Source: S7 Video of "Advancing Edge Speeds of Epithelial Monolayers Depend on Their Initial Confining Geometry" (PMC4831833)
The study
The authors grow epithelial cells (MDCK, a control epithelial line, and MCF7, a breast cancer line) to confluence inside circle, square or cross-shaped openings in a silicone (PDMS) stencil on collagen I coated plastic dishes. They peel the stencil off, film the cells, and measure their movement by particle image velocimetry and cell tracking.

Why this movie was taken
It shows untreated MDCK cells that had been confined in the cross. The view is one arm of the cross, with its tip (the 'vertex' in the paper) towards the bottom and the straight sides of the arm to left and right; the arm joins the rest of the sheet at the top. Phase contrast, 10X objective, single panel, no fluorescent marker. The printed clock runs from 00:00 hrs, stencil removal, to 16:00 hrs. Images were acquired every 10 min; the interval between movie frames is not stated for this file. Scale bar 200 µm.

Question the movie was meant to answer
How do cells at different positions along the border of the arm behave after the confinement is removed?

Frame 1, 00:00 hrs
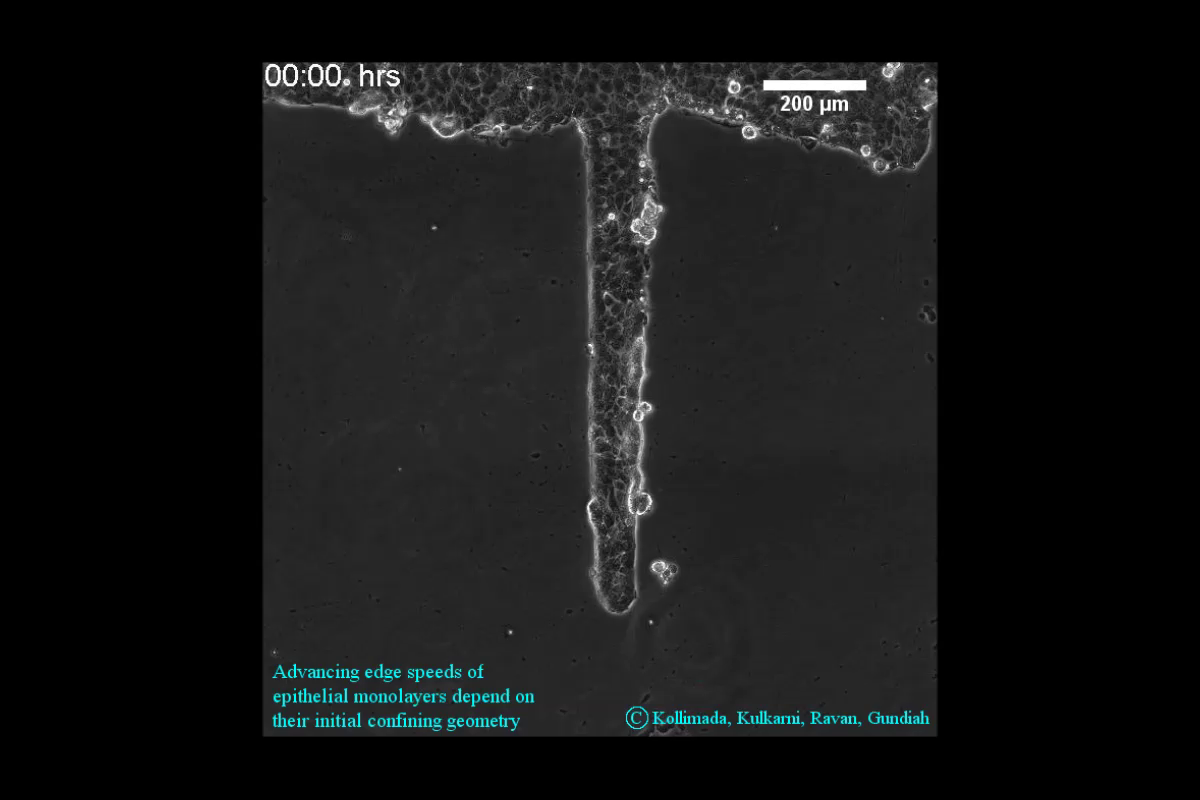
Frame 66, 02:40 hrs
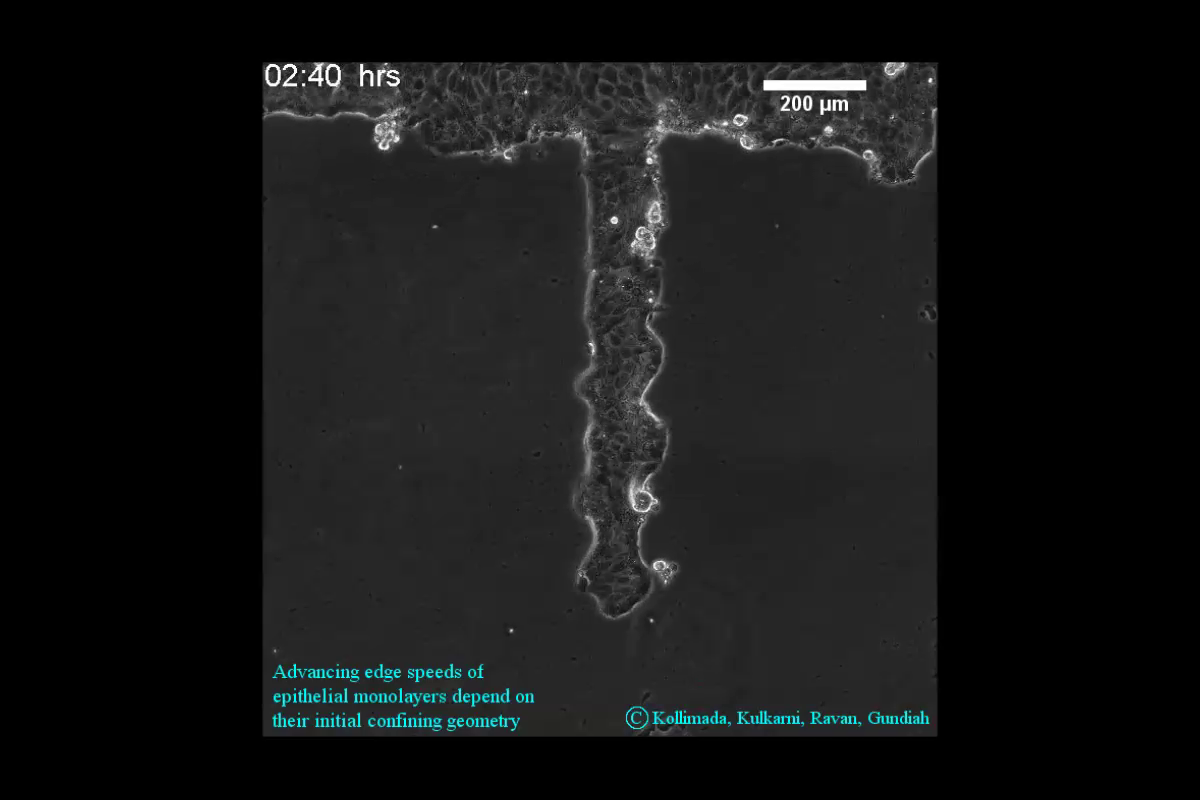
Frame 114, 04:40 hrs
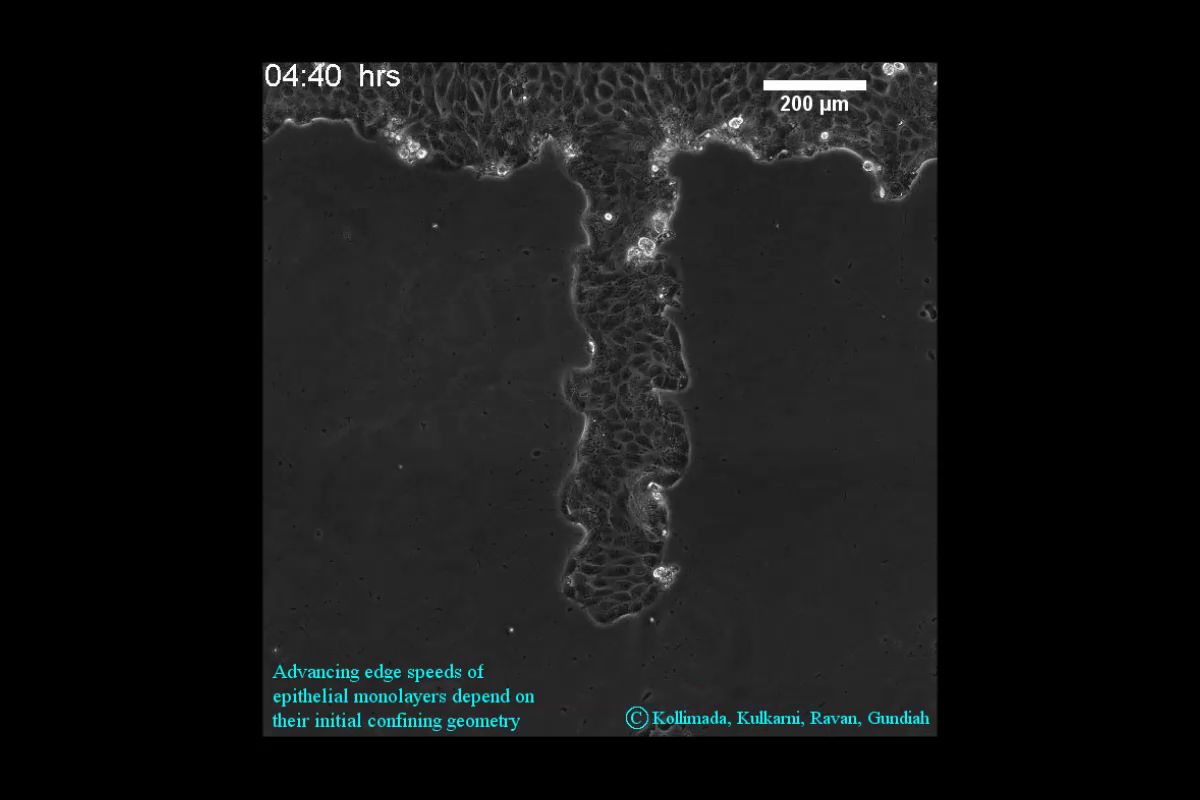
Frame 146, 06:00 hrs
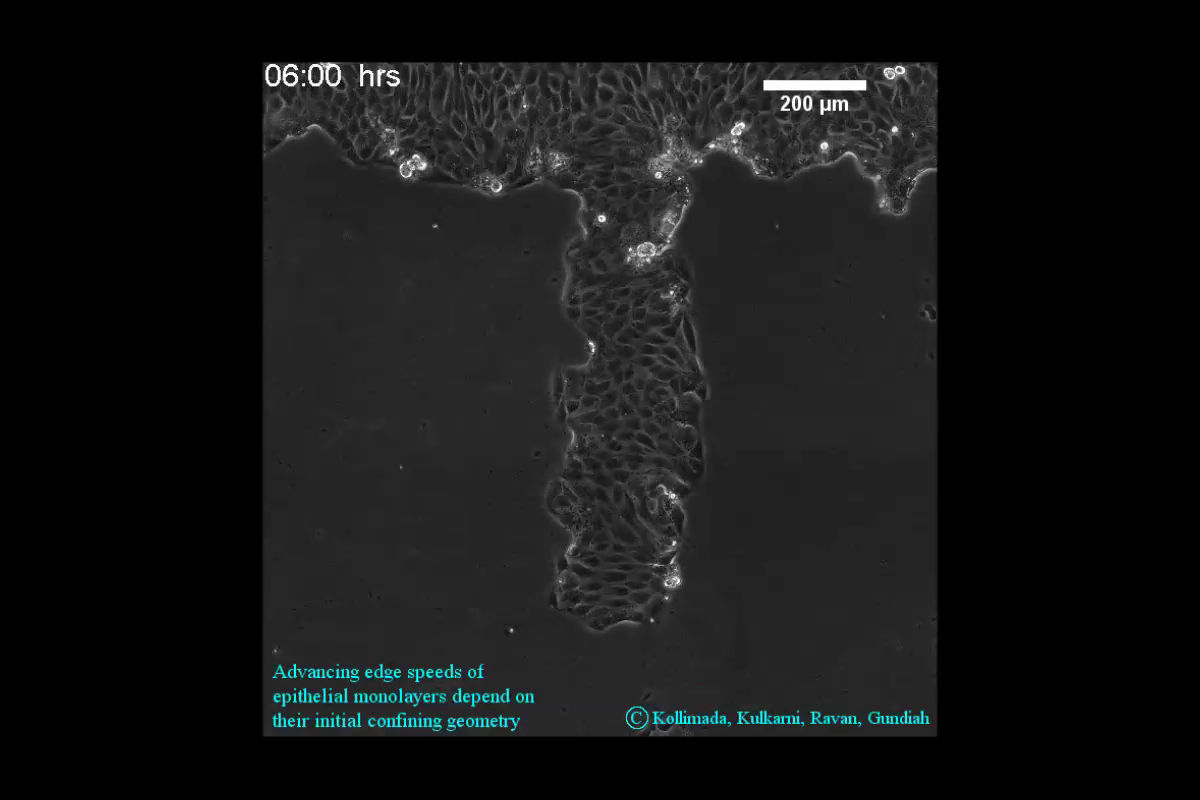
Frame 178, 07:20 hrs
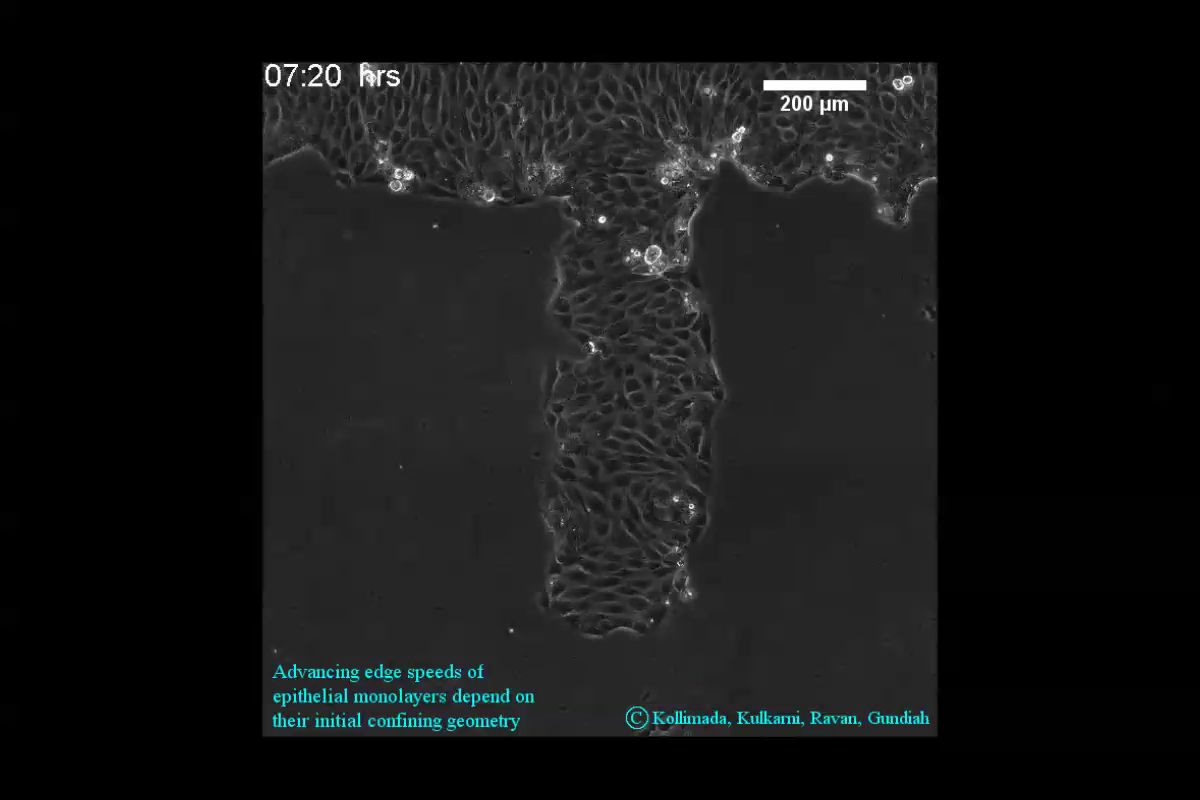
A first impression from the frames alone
Lobes on one flank face notches on the other, so the narrow arm becomes sinuous. Seen: from about 01:20, and clearest at 02:40-04:00, the two deep right-flank notches lie almost opposite the two main left-flank lobes. The right lobe between them faces a left recess. Same-side lobes are roughly 200 µm apart by eye. Known: in MDCK sheets motion is correlated over many cell diameters, comparable to or longer than this arm's starting width. Inference: the two borders may not be independent. Cells leading on one side may drag shared followers away from the other, setting a mechanical antiphase. The alternative is that refractile cells fixed the right notches and the left match is chance, since there are only about two pairs.

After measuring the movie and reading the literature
Bulges face notches across a narrow cell strip
In one narrow strip of spreading kidney cells, bulges on one side faced notches on the other for about an hour and a half, but this held in only one of two untreated strips filmed, and a pull across the strip was not shown.

The claim that a pull across the strip sets the pattern needs replicate arms, several widths and one flank held confined. None could be run, and the one untreated replicate on film did not reach significance. What follows is one arm.

When the stencil is lifted, the flanks of this narrow MDCK arm break into lobes, separated by notches that stay near the old border. The first reader noticed that lobes on one flank face notches on the other. That is in the pixels. At 03:20 both left lobes lie within 33 µm of a right notch, and the right lobes face left recesses. With rounded cells removed from the right outline, the flanks' outward displacements are anticorrelated at 02:40-04:00 (r about -0.5 to -0.57), below p=0.05 at 2 of 7 time points, and the midline wavers more than the width. By 04:40 it is gone. Drift is too small to matter.

The statistics are thin: about ten independent stretches of border, in a place chosen because it looked striking. The upper arm runs the other way, and uncorrected outlines give a weak correlation. Flow mostly fans out from a slow midline, though at one right lobe it crosses the midline, and one row in one interval moves left as a block. Edge velocities are clearly opposed in 1 of 8 intervals.

A simpler cause is visible at time zero. Of nine lobes and notches, five have a forerunner nearby: a refractile spot, rounded cells, specks or an existing bump. Four do not. That landmarks cause the pattern is inferred from position and was not tested against chance.

Other arms divide. In the neighbouring S6 arm, lobes grow on the left beside a nearly straight right border; the correlation is negative but not significant, then turns positive. MCF7 arms and blebbistatin-treated MDCK show none, but are not true replicates. The source paper's Fig 11B, edge speeds on two opposite borders of another arm, looks alternating near the tip: my eye-read values give r about -0.35 raw and -0.55 smoothed, p about 0.045, fading over the full length. The picture in Fig 11A is mixed.

The paper, which I opened, reports leaders every 125 µm and plots opposite borders together; I found no comment on how they line up. A 2018 study, seen only as an abstract, limits a leader's territory by force-transmission length. I put landmarks with coincidence at about 55%, plain chance 20% and coupling 22%.

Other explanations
1. Cross-strip mechanical coupling (the first reader's idea), about 22%. Tests it needs: many arms, several widths, one flank kept confined. None can be run here. For: r=-0.57, p=0.03, at 03:20; Fig 11B speeds, read by eye, give -0.35 raw and -0.55 smoothed within 700 µm of the tip (p 0.045), -0.33 to -0.53 within 900 µm (p 0.04-0.06); one row (y=490, 02:00-02:40) moves left at all five points by 7-12 µm/h. Against: Fig 11B over its full length is only -0.25 to -0.34 (p 0.10-0.20); interval edge velocities are significantly anticorrelated in 1 of 8 intervals (02:00-02:40, -0.58, p=0.02; others -0.06 to -0.28); velocities at the outermost two columns correlate only -0.19 to 0.5 over six intervals, with no significance test; S6 upper arm is null.
2. Chance match of two roughly periodic edges without landmarks, about 20%. For: about two pairs, effective n about 10, chosen after seeing it; the lag scan is as strongly positive at about -78 µm. Against: two random notches both within 33 µm of the two lobes occurs about 4% of the time, though not corrected for choosing the place.
3. Imaging or tracing artefact, about 3%. Against: visible in raw frames; drift at most 2 px. My outline correction at the rounded cells strengthens the correlation, so part of its size depends on that choice.

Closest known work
Nearest paper opened: PMC4831833 (the source). Same: the same kind of arm, regular leaders along each edge, opposite-edge speeds plotted. Left as new: only an explicit statement and measurement of the left-right phase, in one arm.
PMC6110746 (abstract seen; not opened): follower forces choose leaders, and a leader's territory is limited by the length of collective force transmission. Two free edges of a narrow strip are not mentioned in the part seen.
PMC13117676 (abstract seen; not opened): leader-follower coupling range in single-file cell trains; different geometry.
Four abstract-level searches found no report of left-right antiphase fingering in a strip; this is a limited search.

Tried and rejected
First two tracings failed because the picture frame was filled as tissue; fixed in a check. S6 upper-arm tracings in checks failed or were offset, and a check caught two background specks; a check is relied on. The S6 wide horizontal arm was not measured because a check stopped on an error, so width dependence in untreated MDCK is untested. S5 tracing is usable only to about frame 180: r 0.16 to 0.21; its 0.42 at frame 240 is from a faulty outline. S8: -0.16 to 0.15; S9: 0.21 to 0.43; none significantly negative. PIV windows (about 45 µm) overlap between adjacent columns, so only the outermost two were compared for independence, and matches near rounded cells are unreliable. Fig 11B values were read by eye and are speeds, not signed displacements.

